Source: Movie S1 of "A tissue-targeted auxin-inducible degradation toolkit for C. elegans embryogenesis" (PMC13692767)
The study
The authors build C. elegans strains in which tissue-specific promoters drive the plant F-box protein TIR1(F79G), intended to target AID*-tagged proteins for degradation when an auxin analog is added, and film embryos developing in wells.

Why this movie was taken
To test two array strains and show how they were quantified. Top half: Pelt-2 promoter (labelled INTESTINE); bottom half: Pelt-1 promoter (labelled SKIN, meaning epidermis). In each half, the upper row is without auxin and the lower row with 50 µM eggshell-permeable auxin (5-Ph-IAA-AM). Green: AID*::GFP::MAD-1, a nuclear envelope marker expressed in all tissues. Red: mCherry::H2B, a nuclear reporter made from the same operon as TIR1. Columns, left to right: merge; data inside a mask made by thresholding and dilating the red signal; outlines of green area within the mask; outlines of the red area. The methods describe a single central plane for quantification and 20 min imaging intervals; no clock or scale bar is visible in the frames seen.

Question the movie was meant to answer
How does the green signal in red-marked cells, and elsewhere in the embryo, compare with and without auxin over development?

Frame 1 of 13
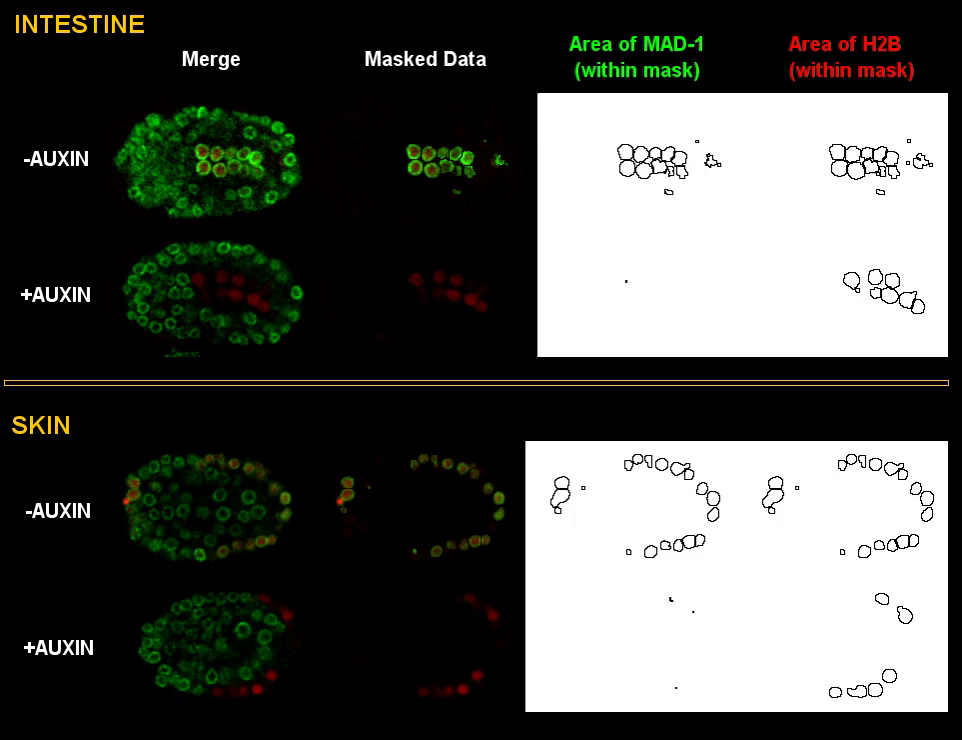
Each embryo carries MAD-1 fused to a degron and GFP. MAD-1 is a spindle checkpoint protein that sits at the nuclear envelope between divisions, so nearly every interphase nucleus wears a GFP ring. TIR1(F79G) is a plant F-box protein that joins the worm's own SCF ubiquitin ligase. The auxin analog bridges TIR1 to the degron, and the proteasome then destroys the tagged protein. TIR1 is made only where elt-2 (gut) or elt-1 (epidermis) promoters fire, and mCherry::H2B from the same operon reports those cells. The experiment asks whether MAD-1 disappears there and nowhere else.

The embryos are rounded and unelongated. Without auxin, gut precursors lie in two central rows, each H2B-marked nucleus still ringed by MAD-1, and H2B-marked epidermal nuclei at the embryo's surface also keep their rings. So making TIR1 does not by itself clear MAD-1. With auxin, marked gut and epidermal nuclei have essentially no detectable MAD-1, leaving only specks within the mask, while unmarked neighbours keep clear rings. Degradation therefore appears confined to TIR1-expressing cells and was already under way before filming, so its onset is not captured. The auxin-treated epidermis shows fewer marked nuclei in this plane, possibly from differences in stage, orientation or array expression.

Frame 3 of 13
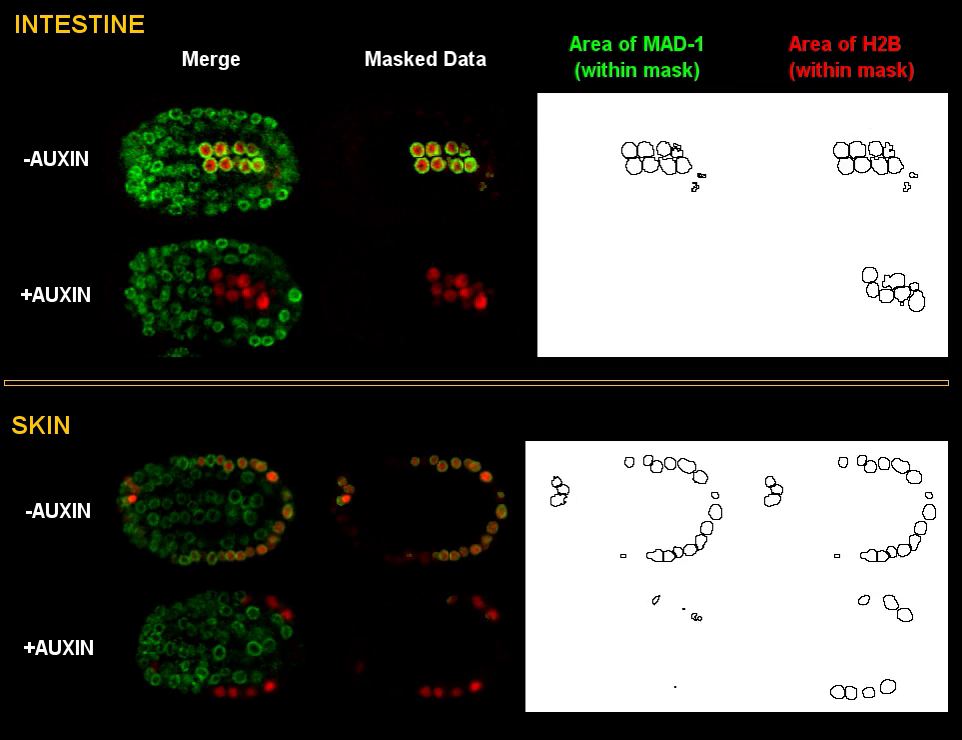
The gut cells keep building up the operon's products. H2B brightens in their nuclei with and without auxin, so TIR1 is probably rising too, although H2B is stable and mCherry matures slowly, making it a lagging readout. Without auxin, the brighter gut nuclei still wear full MAD-1 rings, and MAD-1 area nearly matches H2B area. This strengthens the case that even more TIR1 does little until auxin links it to the degron. With auxin, the last MAD-1 speck in the gut mask is gone, so destruction is keeping pace with any new synthesis while unmarked neighbours keep their rings.

Epidermal H2B also strengthens, and untreated nuclei keep MAD-1. The few small MAD-1 patches in the treated epidermis are probably neighbours' rings caught by the dilated mask, or incomplete loss in weakly marked cells. Treated gut nuclei look more crowded than the control's two neat rows, but tilt or focal plane could explain that. None of the embryos has visibly elongated.

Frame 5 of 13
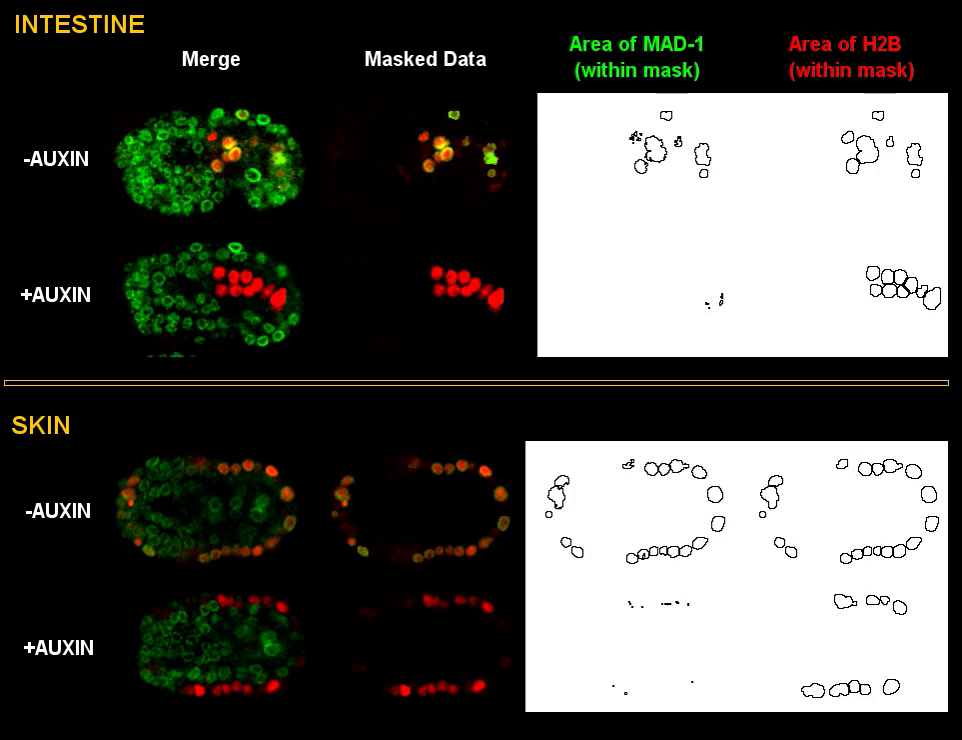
The untreated intestine-strain embryo has begun bending into a comma: a cleft now indents one side, presumably ventral, separating the body from the future tail. From other work, this early elongation is driven largely by actomyosin tension in the epidermis. Its gut probably bends and rotates with the body, breaking up the two neat rows. Most marked gut nuclei still in view keep MAD-1.

One cell at the very front of the gut is probably dividing. Its H2B is packed into a small, intense bar and it has lost its MAD-1 ring, as expected when chromosomes condense and the nuclear envelope opens. In other work, pairs of "star cells" at the two ends of the gut divide once more while the remaining gut cells stay in interphase (PMC8245128). A nucleus of the same strain on the dorsal surface also carries weak H2B and a full ring, and lies outside the gut.

The treated gut keeps accumulating H2B and shows two clearer rows with only MAD-1 specks. It has no comparably deep cleft, but one pair cannot separate an auxin effect from staging. In treated epidermis, more marked nuclei enter view while MAD-1 shrinks to specks; untreated epidermal nuclei retain it. Neither skin embryo has visibly folded.

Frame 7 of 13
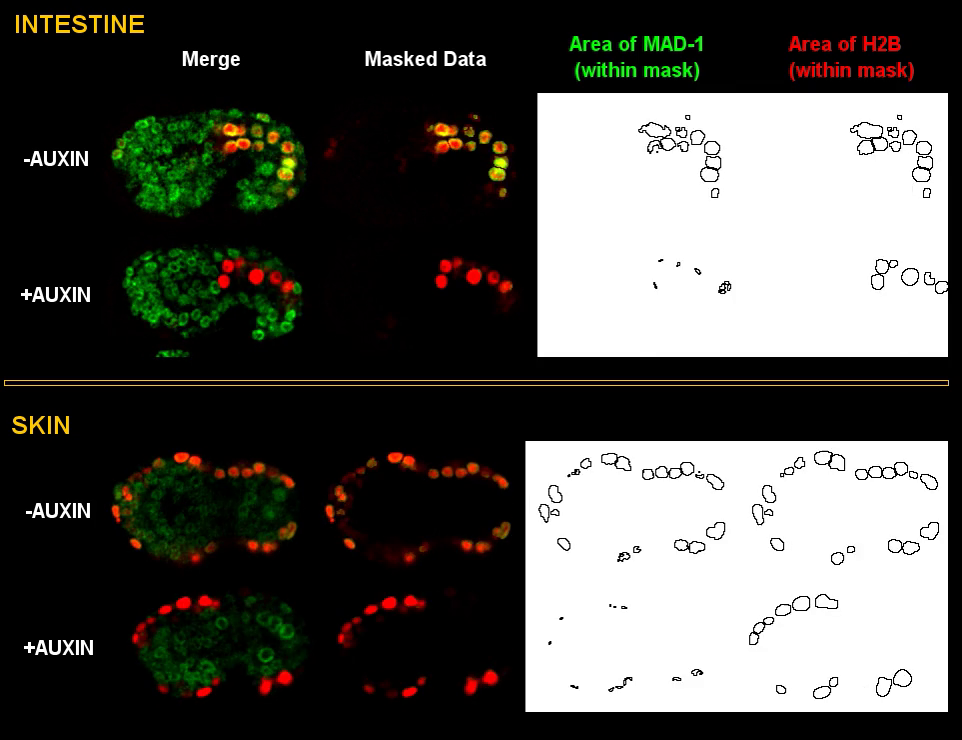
Both intestine-strain embryos are now folding, and the gut bends with the body. In the untreated embryo the cleft has deepened. Its front gut first shows a tight cluster of small ringed nuclei, then a paired file curving into the tail, nearly all with MAD-1. No ringless condensed nucleus remains at the front, which fits a completed division with rebuilt envelopes better than auxin-independent MAD-1 loss. Two nuclei at the tip of the head also carry weak H2B and MAD-1. They cannot be gut, so the array is probably expressed weakly outside its intended tissue.

The auxin-treated embryo has formed its own cleft, so gut depletion of MAD-1 does not prevent early bending; its lag was probably staging or orientation. Fewer marked gut nuclei remain in plane, still without rings. The MAD-1 patch near the tail probably comes from an adjoining unmarked nucleus.

The skin embryos are also changing shape: the untreated body narrows behind the head, and the treated one indents on one side. Treated epidermal nuclei now line the head but are missing from part of the posterior surface, through rolling or cell movement. H2B there is bright and MAD-1 only specks, so depletion holds through early morphogenesis.

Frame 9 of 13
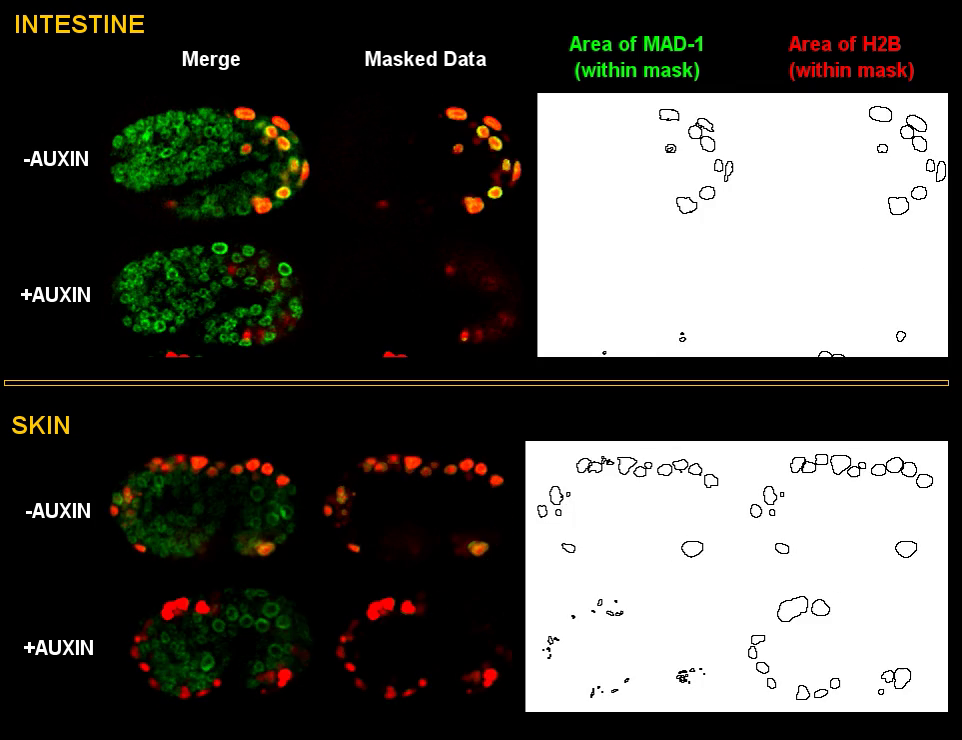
The intestine-strain embryos are elongating past the comma stage. The untreated one changes most late in the interval, when its tail extends forward beneath the body and the cleft becomes a long slit. Its gut is carried around the posterior bend, breaking up the paired file seen earlier. Marked nuclei around the turn still carry MAD-1, so accumulated TIR1 has not cleared it without auxin. Three flattened H2B-marked nuclei lie on the outermost surface, outside this file. They are probably epidermal cells expressing the array, though gut cells cut obliquely remain possible; they too keep MAD-1.

The auxin-treated tail also lengthens, so gut depletion does not block this step. Its marked nuclei have largely left the plane, leaving faint H2B, so the near-zero MAD-1 area now says little about degradation. The H2B outlines below it belong to a neighbouring embryo. Unmarked cells, including large surface nuclei that are probably epidermal, keep crisp rings.

Both skin embryos now have a deep cleft. Treated epidermal cells still line the head with bright H2B and only MAD-1 fragments, more numerous where weakly marked nuclei cluster posteriorly, probably from adjoining rings or incomplete loss. Untreated epidermal nuclei mostly retain MAD-1, while fewer remain visible along the indented side.

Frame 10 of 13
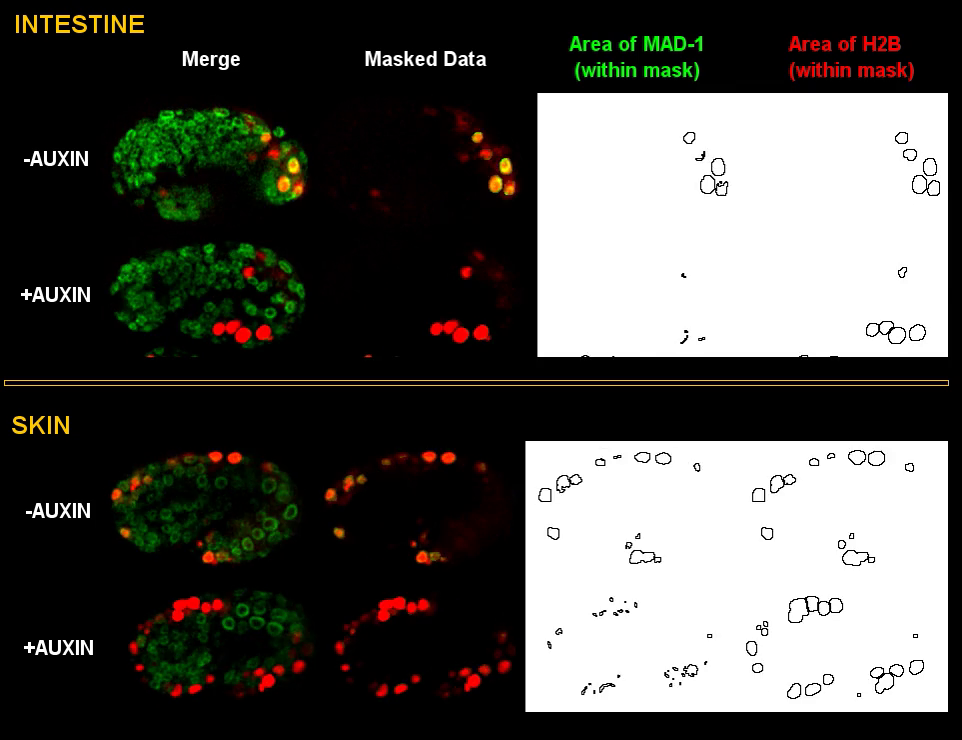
The auxin-treated gut now gives a cleaner test of depletion. Four large gut nuclei with intense H2B have come into plane along the folded posterior body, and none has a MAD-1 ring. The few specks lie at their edges, probably from adjoining unmarked nuclei, which keep crisp rings. Depletion in the gut therefore persists into elongation, resolving the nearly empty mask of the last note. H2B looks brighter mainly because these nuclei entered focus.

The untreated intestine-strain embryo has shifted so that its tail and posterior bend are cut separately by the plane. Rolling is likely, and early muscle twitching possible. Its brightest gut nuclei retain MAD-1; a dimmer one shows only a fragment, probably through focus.

The untreated skin embryo folds further, and its remaining marked nuclei mostly keep MAD-1. More treated epidermal nuclei appear posteriorly, mostly with fragments, but one nearly complete outline in a cluster leaves a neighbour's ring or local incomplete loss possible.

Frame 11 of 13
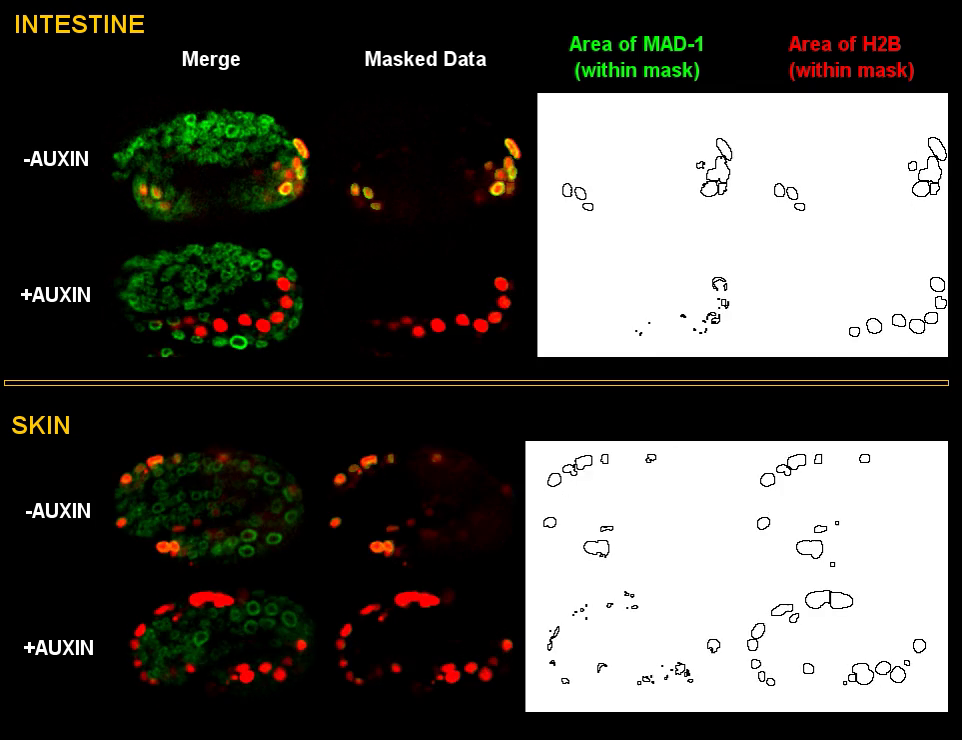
The gut is stretching with the body as both intestine-strain embryos extend their tails farther beneath the head. In the auxin-treated embryo, H2B-marked nuclei now form nearly a single file around the posterior bend and into the tail, so more of the gut can be scored. None wears a clear MAD-1 ring, although partial arcs enter the mask around the bend, probably from adjoining unmarked nuclei. One large unmarked nucleus at the body's outer surface, probably epidermal, keeps a very bright ring, showing that depletion still follows cell identity. In the untreated embryo, marked nuclei at the bend and three farther along the tail keep MAD-1. One of them is flattened on the outer surface and may again be epidermis rather than gut.

Untreated epidermal nuclei also mostly retain MAD-1. Treated dorsal epidermal nuclei, already crowded in earlier frames, now merge into one elongated patch, probably because very bright neighbours touch or stretch as the embryo elongates; without a membrane marker, cell fusion cannot be inferred. Most show only MAD-1 fragments, but an isolated posterior nucleus has a nearly complete outline, making local incomplete loss somewhat more plausible.

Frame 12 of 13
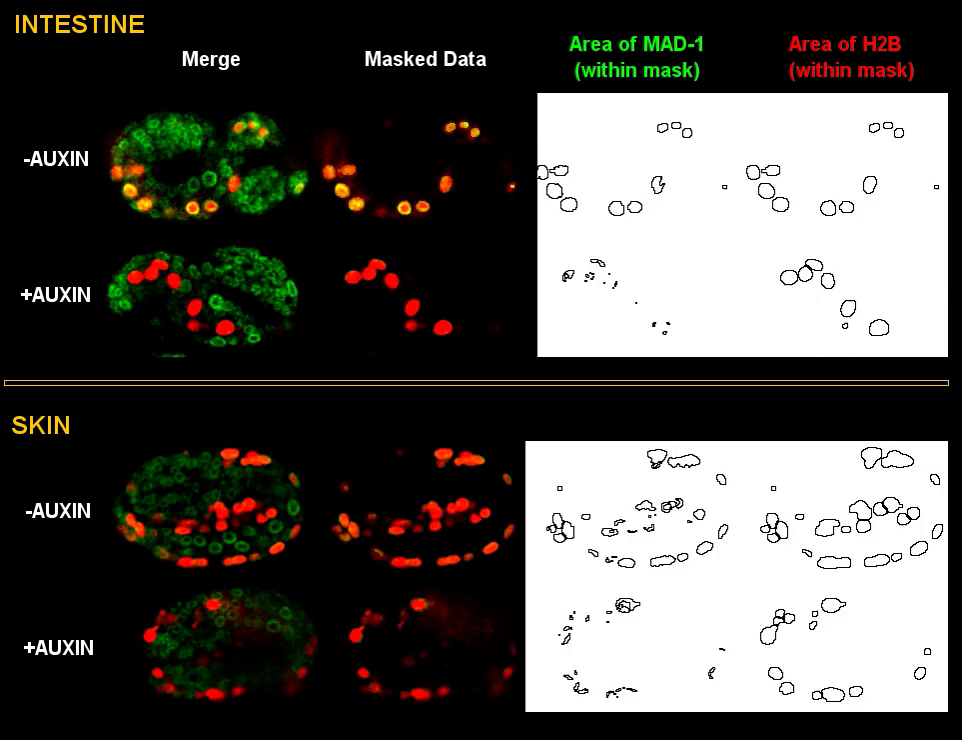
The embryos have probably begun moving by muscle contraction. Both intestine-strain bodies are rearranged within one interval, too abruptly for elongation alone; worm embryos normally start twitching around this stage, though passive rolling remains possible. The treated embryo's gut now runs as a bent file through a different part of the embryo, so gut depletion does not prevent this repositioning. All its bright H2B nuclei lack MAD-1 rings. Arcs and specks still enter the mask, now mainly beside nuclei at one end of the file, where unmarked nuclei crowd against them; this favours neighbours as the source. A large, round unmarked nucleus beside the gut keeps a bright ring. Untreated marked nuclei, including three in a separately cut loop, almost all keep MAD-1.

Many more untreated epidermal nuclei enter the plane. Those along the outer surface mostly retain MAD-1, but those in the central rows carry about half as much, with fragmentary outlines, despite equally strong, sharp H2B. Unmarked nuclei close by in the same plane have crisp rings, so focus is a weak explanation; naturally lower MAD-1 or some auxin-independent loss fits better. Treated epidermis remains mostly fragmentary. The posterior nuclei now show only slivers, while one dorsal nucleus has a substantial MAD-1 outline, from an overlapping neighbour or local incomplete loss.

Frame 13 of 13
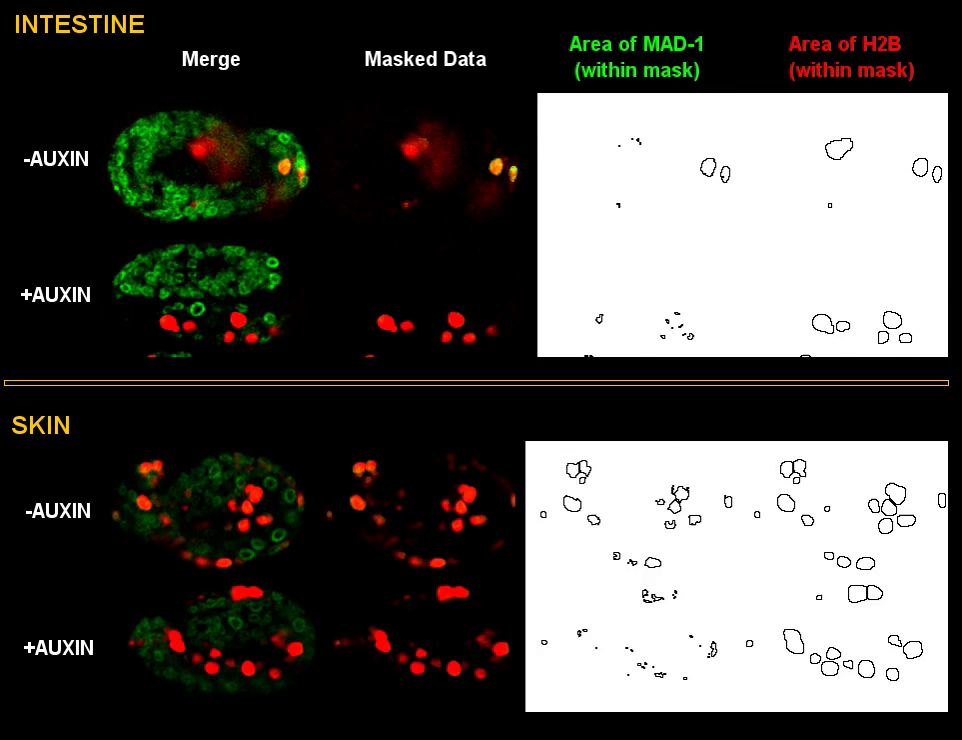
The embryos are now probably twitching. All four have been rearranged again within one interval, and repeated abrupt shifts favour muscle contraction over passive rolling. The auxin-treated intestine embryo lies folded into two parallel lengths, consistent with roughly twofold elongation, so losing gut MAD-1 blocks neither extension nor probable movement. This fits MAD-1's main role in mitosis: from other work, most embryonic divisions are over by this stage. Its H2B-marked gut nuclei still lack rings, while a large unmarked neighbour keeps a bright one.

The untreated gut has mostly left the plane. Its two sharp marked nuclei keep MAD-1; a third, with hazy H2B, has only specks, probably through defocus or motion rather than degradation.

Untreated epidermal nuclei keep more MAD-1 than treated ones, but many outlines in the central cluster are partial, so modest auxin-independent loss there remains possible. Treated epidermal nuclei show only fragments, and no substantial outline like the earlier dorsal one remains in view, which weakens the case for persistent incomplete loss.

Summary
The worm's SCF ubiquitin ligase, carrying TIR1(F79G), destroys degron-tagged MAD-1 only when the auxin analog links them. Gut or epidermal promoters decide which cells make TIR1, and H2B marks those cells. If each frame is one 20 min interval, the movie spans about 4 h. At the start, treated marked nuclei already lack MAD-1 rings, so onset is not captured. H2B then accumulates, and probably TIR1 with it, yet most untreated marked nuclei keep MAD-1. The untreated intestine-strain embryo starts to indent at about 60 min and has a clear cleft by 80 min (frames 4–5); its treated partner follows at about 100 min (frame 6), when the skin embryos also begin to change shape. At about 80 min one front gut cell of the untreated embryo is probably in its last division. Tails extend from about 140 to 200 min (frames 8–11), carrying the gut around the posterior bend. Abrupt rearrangements at about 220–240 min (frames 12–13) probably reflect muscle twitching. Depletion largely persists throughout.

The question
The movie answers clearly for the gut and largely for the epidermis. In the first five frames, MAD-1 covers 0–3% of the H2B area in treated gut and 2–10% in treated epidermis, against 89–99% without auxin. Unmarked cells keep rings. Later the treated fraction rises to 8–37% in well-filled gut masks (frames 10–13) and 14–38% in epidermis (frames 7–13), but as arcs and fragments, not gut rings. Crowded neighbours entering a mask widened by brighter H2B are the likeliest source; local incomplete loss remains possible in epidermis (frames 10–12). Untreated epidermis falls to 67% in frames 12–13, mainly in central nuclei with sharp H2B, so modest auxin-independent loss there is possible, as is naturally lower MAD-1. Frames 8–9 say little about the treated gut because few marked nuclei are in plane. One embryo per condition and one plane limit measurements of completeness, and degradation speed cannot be judged.

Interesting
1. A cell at the front of the untreated gut has compact, intense H2B and no MAD-1 ring in frame 5, and clustered, ringed nuclei occupy that region in frame 6. This fits the final division of the gut's end "star cells", which other work places after the gut primordium has polarized (PMC8245128). Confidence is moderate. The treated gut is already depleted before then, so it may have to divide without detectable MAD-1. Film the gut in volumes every minute, count to 20 nuclei, and score chromosome segregation. The treated gut still bends and extends; confidence is high for continued morphogenesis, low for normal gut function.

2. The intestine array probably leaks into other tissues. In the untreated embryo, two nuclei at the head tip (frames 6–8) and several on the dorsal or outer surface, some flattened (frames 5, 7, 9 and 11), carry H2B. Confidence is fairly high for the head nuclei, which cannot be gut, and moderate for the surface ones, which may be epidermis. Combine volume imaging with independent gut and epidermal markers, and compare single-copy insertions.

3. Unusually bright MAD-1 rings mark two kinds of unmarked nuclei. Oval ones on the surface of the treated intestine embryo (frames 9 and 11) are probably epidermal. The large round one beside the gut (frames 12–13) may be a primordial germ cell: in the companion gallery movie, auxin with TIR1 from the eft-3 promoter leaves one such large ring while removing most others, whereas TIR1 from the maternal mex-5 promoter leaves none. From other work, gut cells contact and take up lobes of these germ cells (PMC9536838). Confidence is moderate. Add a germline marker, then quantify MAD-1 per envelope area.

